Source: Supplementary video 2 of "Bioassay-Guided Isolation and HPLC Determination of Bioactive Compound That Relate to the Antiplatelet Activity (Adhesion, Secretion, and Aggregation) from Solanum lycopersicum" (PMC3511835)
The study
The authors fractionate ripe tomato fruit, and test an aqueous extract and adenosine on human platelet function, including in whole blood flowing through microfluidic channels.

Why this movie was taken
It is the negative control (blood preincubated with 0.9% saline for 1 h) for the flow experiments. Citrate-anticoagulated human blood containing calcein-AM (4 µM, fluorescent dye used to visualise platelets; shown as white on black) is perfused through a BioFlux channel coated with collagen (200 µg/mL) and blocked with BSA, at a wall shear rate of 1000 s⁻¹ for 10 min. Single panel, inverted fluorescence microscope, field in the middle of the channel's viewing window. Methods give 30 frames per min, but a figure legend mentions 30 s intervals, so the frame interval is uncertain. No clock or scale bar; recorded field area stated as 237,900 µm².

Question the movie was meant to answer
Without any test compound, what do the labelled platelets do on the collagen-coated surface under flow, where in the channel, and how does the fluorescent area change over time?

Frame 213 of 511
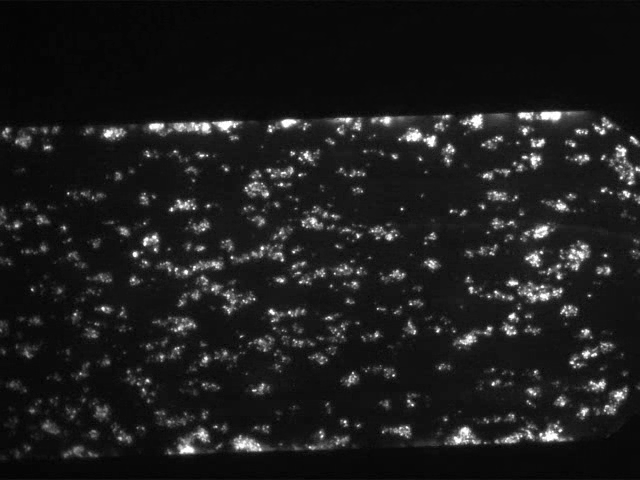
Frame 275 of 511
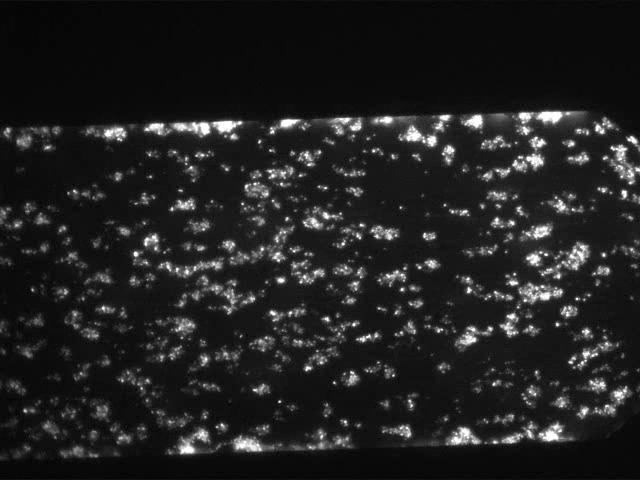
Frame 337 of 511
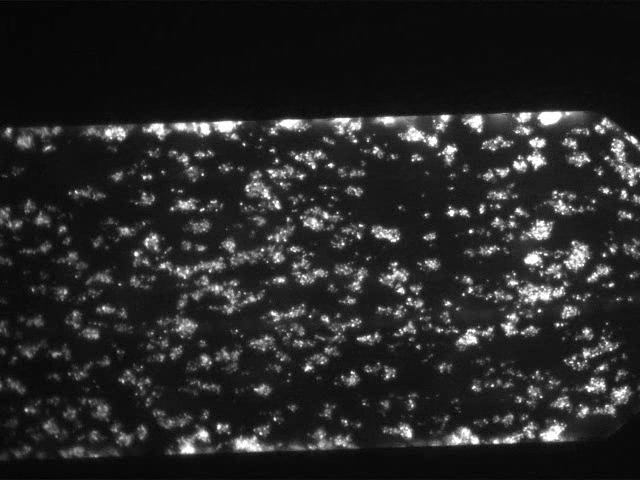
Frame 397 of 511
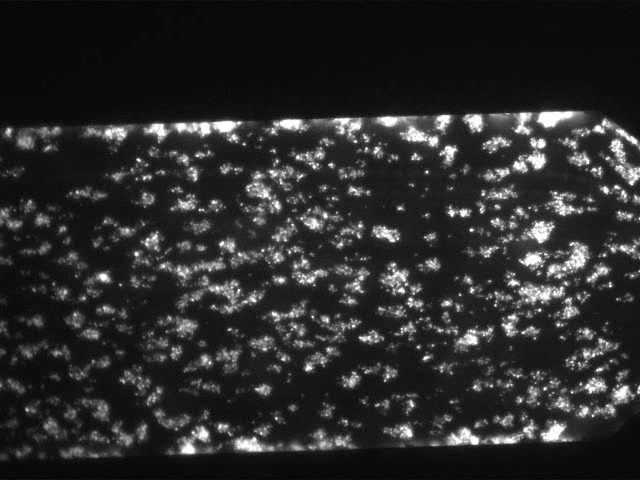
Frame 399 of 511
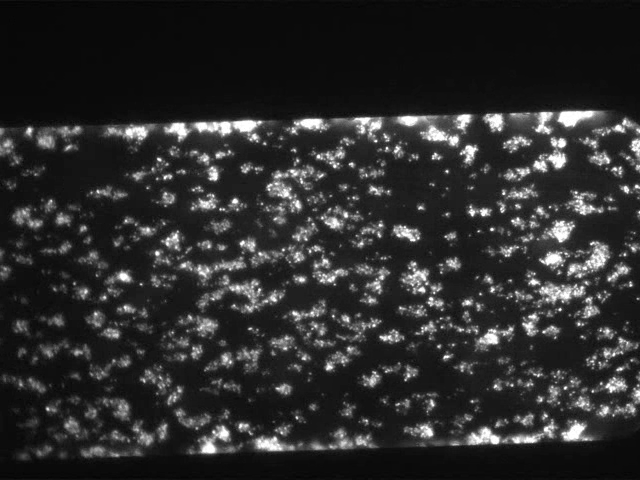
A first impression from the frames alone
Floor that holds single platelets but does not recruit others. Lone points arrest here and keep their places, and a bright cell stays from frame 458 to 469, yet no lasting cluster forms while surrounding patches thicken. Firm arrest and recruitment therefore come apart in space. A guess is that collagen is enough for adhesion but too sparse to cross the activation threshold, or that released ADP and thromboxane are washed away from isolated cells faster than they act.

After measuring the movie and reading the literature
A thin patch that fills slowly, not specially
A thinly covered patch of the collagen floor looked as if it held single platelets that could not attract others, but lone dots there grew about as much as lone dots elsewhere (only ten could be tested), and a patch this empty is expected from random scatter of clusters.

Blood flowing over collagen lays down scattered platelets that grow into clusters. The first reader noticed a thin patch between mid-channel and the upper wall and proposed that single platelets there hold firm but cannot recruit others. The patch is real; a special failure to recruit is not supported, although only ten lone dots could be tested.

What speaks for the reader comes first. The patch gains less coverage than its surroundings in absolute terms, +0.106 against +0.238 and +0.196. It gains 1.3-1.8 SD less than a regression on earlier coverage predicts. Six of the ten dots, those in its interior, gained at most 24 pixels, and one stayed single for some 370 frames. Collagen and platelet activation were not imaged, so the cause cannot be tested.

The patch itself is not a focus, lighting or stage fault: it travels with the floor and its dots are sharp and bright. It was thin from about frame 20.

The reader named a refutation: lone cells here recruiting as often as matched lone cells elsewhere. Within small numbers, that is what is seen. One of 10 inside and 24 of 156 outside gained a second peak within 50 frames; later area gains were 23.5 and 29.5 pixels (p=0.85); matched for time, size and local coverage, 0.11 against 0.12, n=9. The interval on 1 of 10 runs from 0.3 to 45%, so a modest deficit would be missed. Lasting clusters do form: (402,207) in the interior reached 61 pixels, and (465,212) and (416,156), nearer the edges, 127 and about 90. The measure can read zero: with adenosine 1% of 105 lone dots recruited and the median gain was nil.

Why is the patch thin? Platelets land on its free floor as often as elsewhere. Placing the clusters at random gives an emptiest window at least as empty in 25-99% of shuffles, depending on time and null, and at frames 94 and 149 another window was emptier. Chance placement, preserved by growth on existing clusters, is enough (inference). A poorer collagen coat remains possible: retention was 9 of 42 against 100 of 309, p=0.21.

The paper gives only whole-field values; Fig. 3c incidentally shows the darker patch. Clusters with bare floor between are familiar on collagen (PMC7037340; PMC12960359). Nothing is left as new. Limits: one field, ten dots, and a box chosen because it looked empty.

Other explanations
1. Collagen locally poorer, giving fewer lasting sites (about 0.2). For: lower retention 9/42 against 100/309, p=0.21; lower absolute and residual gain. Against: equal landing rate; random placement not rejected. Collagen not imaged.

2. Arrest without recruitment because collagen is below an activation threshold, the proposed reading (about 0.06). For: 6 of 10 dots, those in the interior, gained no more than 24 px. Against: matched recruitment equal, n=9; (402,207), in the interior, reached 61 px. Needed test (collagen overlay, calcium or P-selectin) cannot be run.

3. Released ADP/thromboxane washed away from isolated cells (about 0.03). Against: growth of lone dots does not rise with local coverage (Spearman -0.11 and -0.13; p=0.17 and 0.09; at the stricter threshold -0.17, p=0.03, also the opposite direction). No agonist was measured.

4. Defocus, lighting or stage move: excluded for the gap.

5. The bright cell is a leukocyte or a preformed aggregate: suggested by one-step, saturated arrival; untested.

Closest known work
PMC7037340 (opened), nearest: whole blood over graded collagen. Same: discrete aggregates with bare floor between; few large thrombi at 1-5 ug/mL, many small ones above 10 ug/mL, no effect of concentration beyond that (200 ug/mL used here). Differs: lone platelets not followed over time.

PMC12960359 (passages opened): scattered multilayer clots on collagen and single platelets on VWF, explained by stochastic attachment and detachment. Differs: separate surfaces.

PMC3511835 (opened, source): whole-field quantities only.

Left as new: nothing established. PMC4109023 was seen in search only.

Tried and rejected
Gap as illumination, focus or stage artefact. Lower landing rate (13.63 against 13.62). Lower recruitment, raw and matched (no difference, low power). Lower retention (0.21 against 0.32, p=0.21; 0.25 against 0.34, p=0.42 at a stricter threshold). Non-random gap (placement nulls not rejected at any of seven times). Growth rising with local coverage (opposite sign, weak). A check failed on a coding error and was rerun as a check.

